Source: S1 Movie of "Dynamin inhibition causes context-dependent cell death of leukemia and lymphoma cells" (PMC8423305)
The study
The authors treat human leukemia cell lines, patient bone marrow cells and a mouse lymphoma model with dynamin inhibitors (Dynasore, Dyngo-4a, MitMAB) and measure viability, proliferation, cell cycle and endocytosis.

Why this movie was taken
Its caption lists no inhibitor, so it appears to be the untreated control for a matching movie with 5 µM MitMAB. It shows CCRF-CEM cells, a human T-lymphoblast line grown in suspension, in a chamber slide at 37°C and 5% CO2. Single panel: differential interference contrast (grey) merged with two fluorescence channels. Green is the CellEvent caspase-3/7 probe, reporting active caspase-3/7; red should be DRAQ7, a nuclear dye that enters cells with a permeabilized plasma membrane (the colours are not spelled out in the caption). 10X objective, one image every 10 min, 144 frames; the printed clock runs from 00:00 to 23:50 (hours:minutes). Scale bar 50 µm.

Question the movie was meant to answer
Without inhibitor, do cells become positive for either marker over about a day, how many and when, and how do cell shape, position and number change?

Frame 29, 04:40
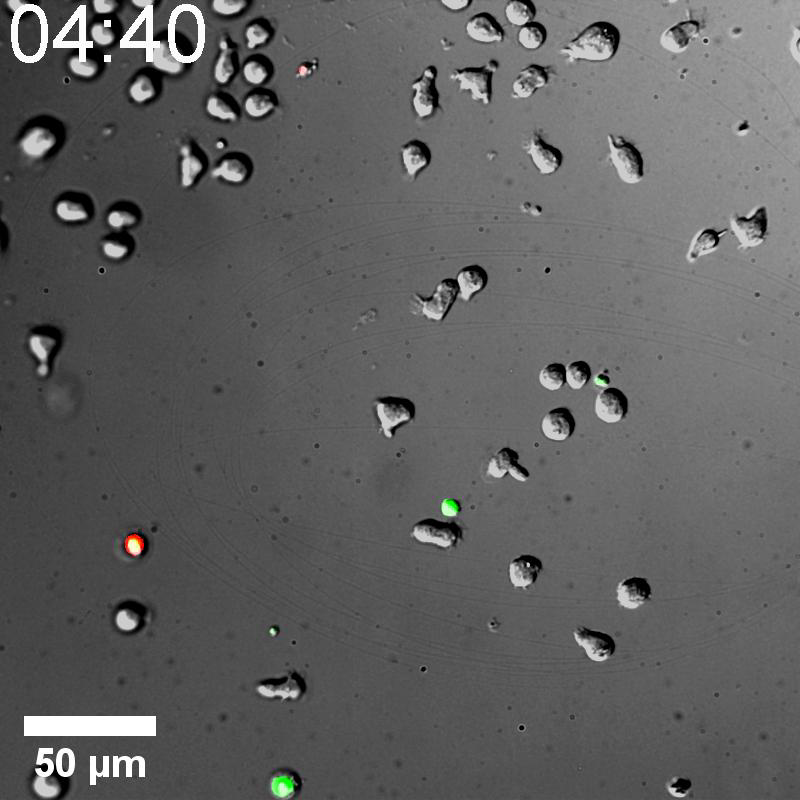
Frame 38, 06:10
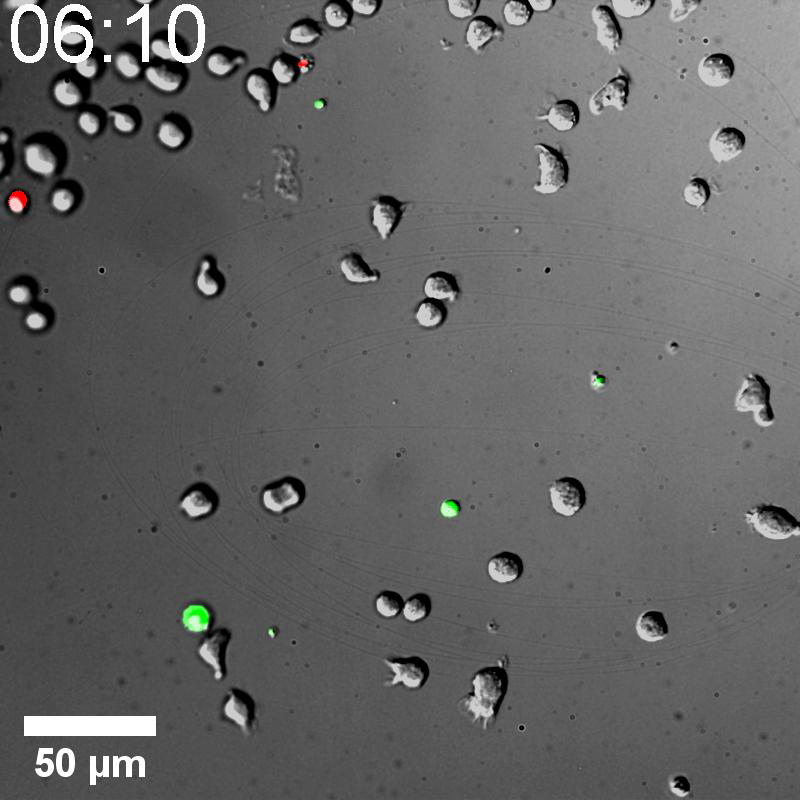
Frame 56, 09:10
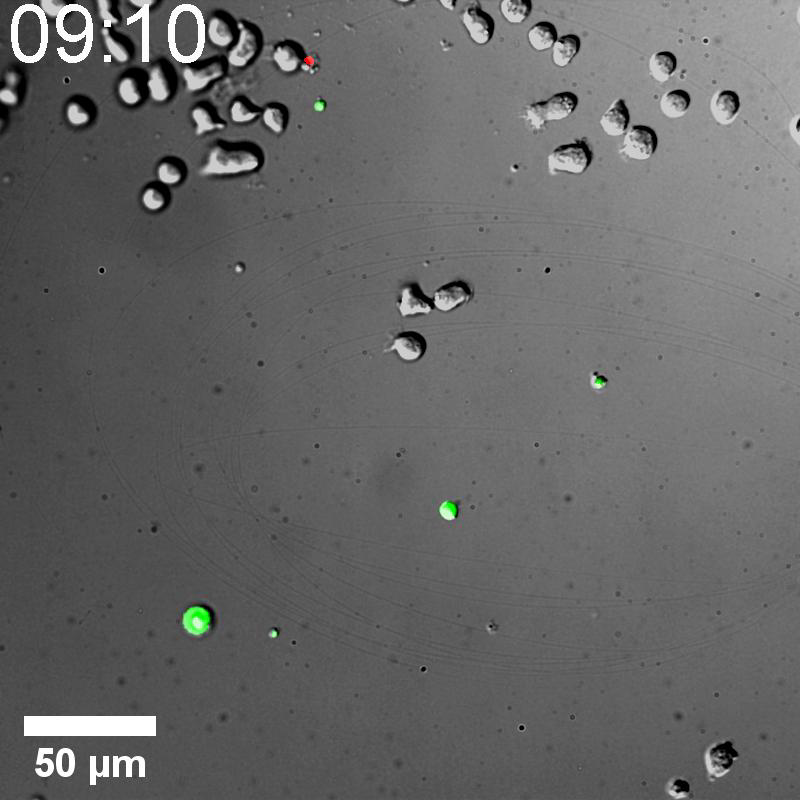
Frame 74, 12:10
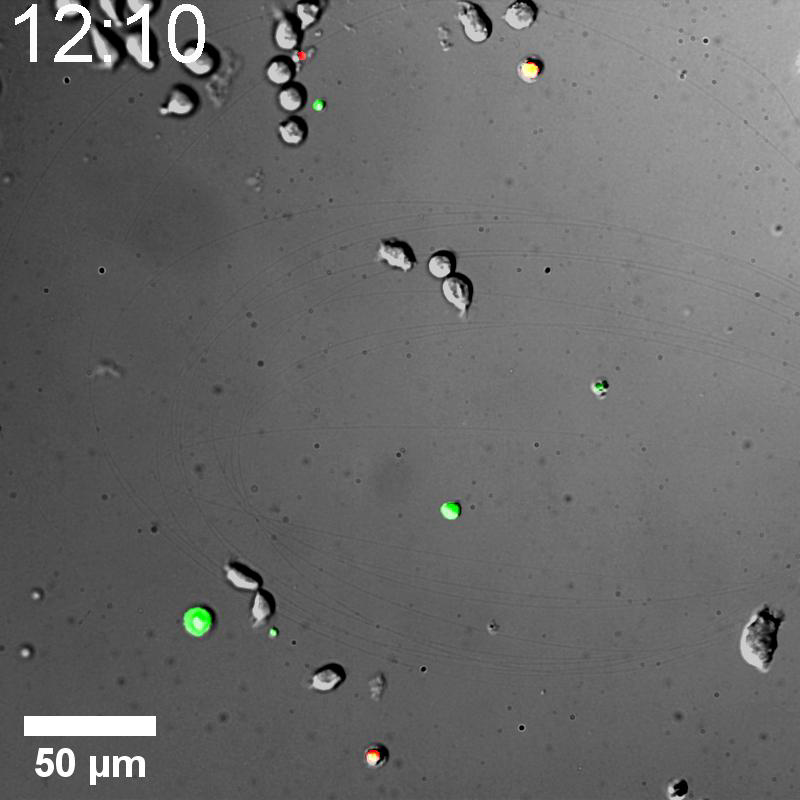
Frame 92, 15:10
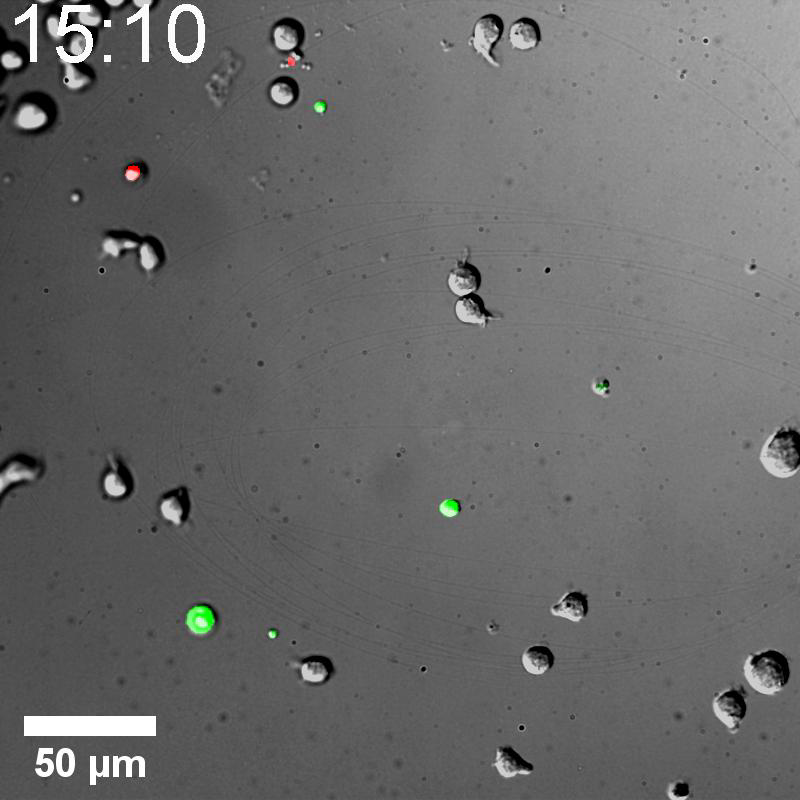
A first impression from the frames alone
Unrelated bodies accumulate at one local capture site. Seen: the beaded DRAQ7-positive remains stop here by about 04:00, a caspase-positive fragment by 05:20, a pale granular sheet by about 06:40 to 07:20, and two round cells by about 12:10 to 13:30. A double-positive corpse reaches the round cells at about 20:20 and is still touching them at 21:40. Loose corpses elsewhere drift near 2 µm/min and should cross this patch in well under an hour. Inference: remains and shed material may form a sticky nucleus (exposed lipid, DNA or matrix), or the patch may lie where flow is slow. The notes treat these anchoring events one by one.

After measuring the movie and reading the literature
Dead-cell debris and live cells stick together
In one untreated leukemia culture, three pieces of dead or shed material and two live cells settled for hours near one spot, but drift is slow all round it, most visitors left quickly, and other debris and cells stuck elsewhere on the adhesion-treated slide, so a special trap is not shown.

The cause of this cluster cannot be tested here: no inert flow tracer, bare-slide image, uncoated slide or DNase control exists. What can be checked is where things stop, and for how long.

In this one untreated CCRF-CEM movie, five of six named bodies do come to rest at the upper left. DRAQ7-positive beaded remains stop by about 04:00, a caspase-positive fragment by 05:10, a granular sheet by about 06:50, and two round cells by about 09:40 and 10:30, earlier than first reported. The sixth, a late double-positive corpse, creeps round the cells for about two hours and leaves; an earlier corpse that touched the beads also left. Nor is this one aggregate: the sheet lies about 35 um and the green fragment about 15 um from the beads.

Drift is slow over the whole upper left: mobile corpses run at 2.0 um/min in the lower field, 1.5 at top right, 0.70 around the patch and 0.61 in it (few corpses). Of 47 visits near the beads, 31 last at most two frames. Both meet the first reader's refuting conditions in part. Four other corpses or fragments stay fixed elsewhere for 18-24 h, and a motile pair stays over 13 h in mid-field without marked remains. The slides were CC2-treated, a surface sold to promote attachment (established knowledge).

Some evidence favours a sticky nucleus. Visits over an hour make up 9 of 46 at the beads against 6 of 190 at other upper-left sites, though they come from few cells and broken tracks. The beads shift as the upper cell moves, so the two are joined. In the MitMAB movie one bead site also has more such visits, 6 of 39 against 75 of 1,814, but not longer ones: 18 of 67 other sites equal or exceed it at three hours. Four fixed bodies in faster flow held almost no cells, 1 of 89 visits.

I commit to independent attachment to an adhesive slide in a slow-drift region, plus local contact between one set of remains and one or two cells (inferred, about 70%).

The passages I read do not discuss this; Fig 5A shows the fixed green bodies without comment. The nearest paper opened, PMC12528690, reports substrate-anchored apoptotic footprints. Left as new is at most that drifted-in remains can hold a live lymphoblast, clear at one site.

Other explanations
1. Sticky nucleus: DRAQ7-positive remains tether passing cells through exposed DNA or lipid. About 20%. For: enriched visits of 7+ frames at 2 of 2 bead sites measured; beads move with the cell. Against: only two lasting cells in S1; S2 site not special for 18+ frames; sheet and green fragment do not touch the beads; 0 of 2 touching corpses kept; 1 of 89 visits of 7+ frames at four other fixed bodies, although these are mostly DRAQ7-negative and in faster flow.
2. Slow flow alone. About 15% as whole cause. For: 0.6-0.7 against 1.5-2.0 um/min. Against: corpses still clear the area, while residents hold place for 13 h; enrichment over upper-left neighbours.
3. Scratch or deposit on the slide. About 10%. Fine lines cross the DIC, but similar lines occur in mid-field and in S3 without marking stopping places. Neither shown nor excluded.
4. Live cell holding the debris rather than the reverse. About 15%. For: beads shift with the upper cell. Against: beads stopped before it came.
5. Frozen or spliced frames. Under 2%: smallest frame-to-frame difference 3.2, never zero, and neighbours move.
Shares overlap because several can act together.

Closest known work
Nearest opened: PMC12528690 (passages). Apoptotic adherent cells leave substrate-anchored membrane footprints that round into vesicles, expose phosphatidylserine and are taken up by phagocytes. Same: dead-cell material fixed to the slide and met by other cells. Differs: footprint made in place by adherent cells; here remains drift in and stick, and the visitors are lymphoblasts.
PMC4490561 (passages opened): beaded apoptopodia in THP-1, and in Jurkat when blebbing is blocked; monocytic cells on poly-L-lysine-coated Lab-Tek. Same: beaded apoptotic remains, DIC, coated chamber. Differs: no capture of passing cells in passages read.
PMC7480589 (search abstract only): live cells carrying phosphatidylserine-positive vesicles in vivo. Differs: no fixed site.
Left as new: at most that remains which drifted in can hold a live lymphoblast in place, seen clearly at one site.

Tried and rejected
First segmentation failed on frame 1, replaced. First resident script crashed, fixed. Static fraction 0.48 in the patch against 0.28 upper left not used: two residents dominate; shifted control 0.02. Visit links break and repeat, so visits are not independent cells. The clock text is masked, which removes part of the S2 bead neighbourhood. Random controls in a check mostly lie in faster flow, hence the upper-left grid. Rejected: any fixed corpse captures cells; the earlier impression of a clean S2 repeat from a raft round the beads, since 18 of 67 S2 sites hold cells as long. Searches found no direct match.

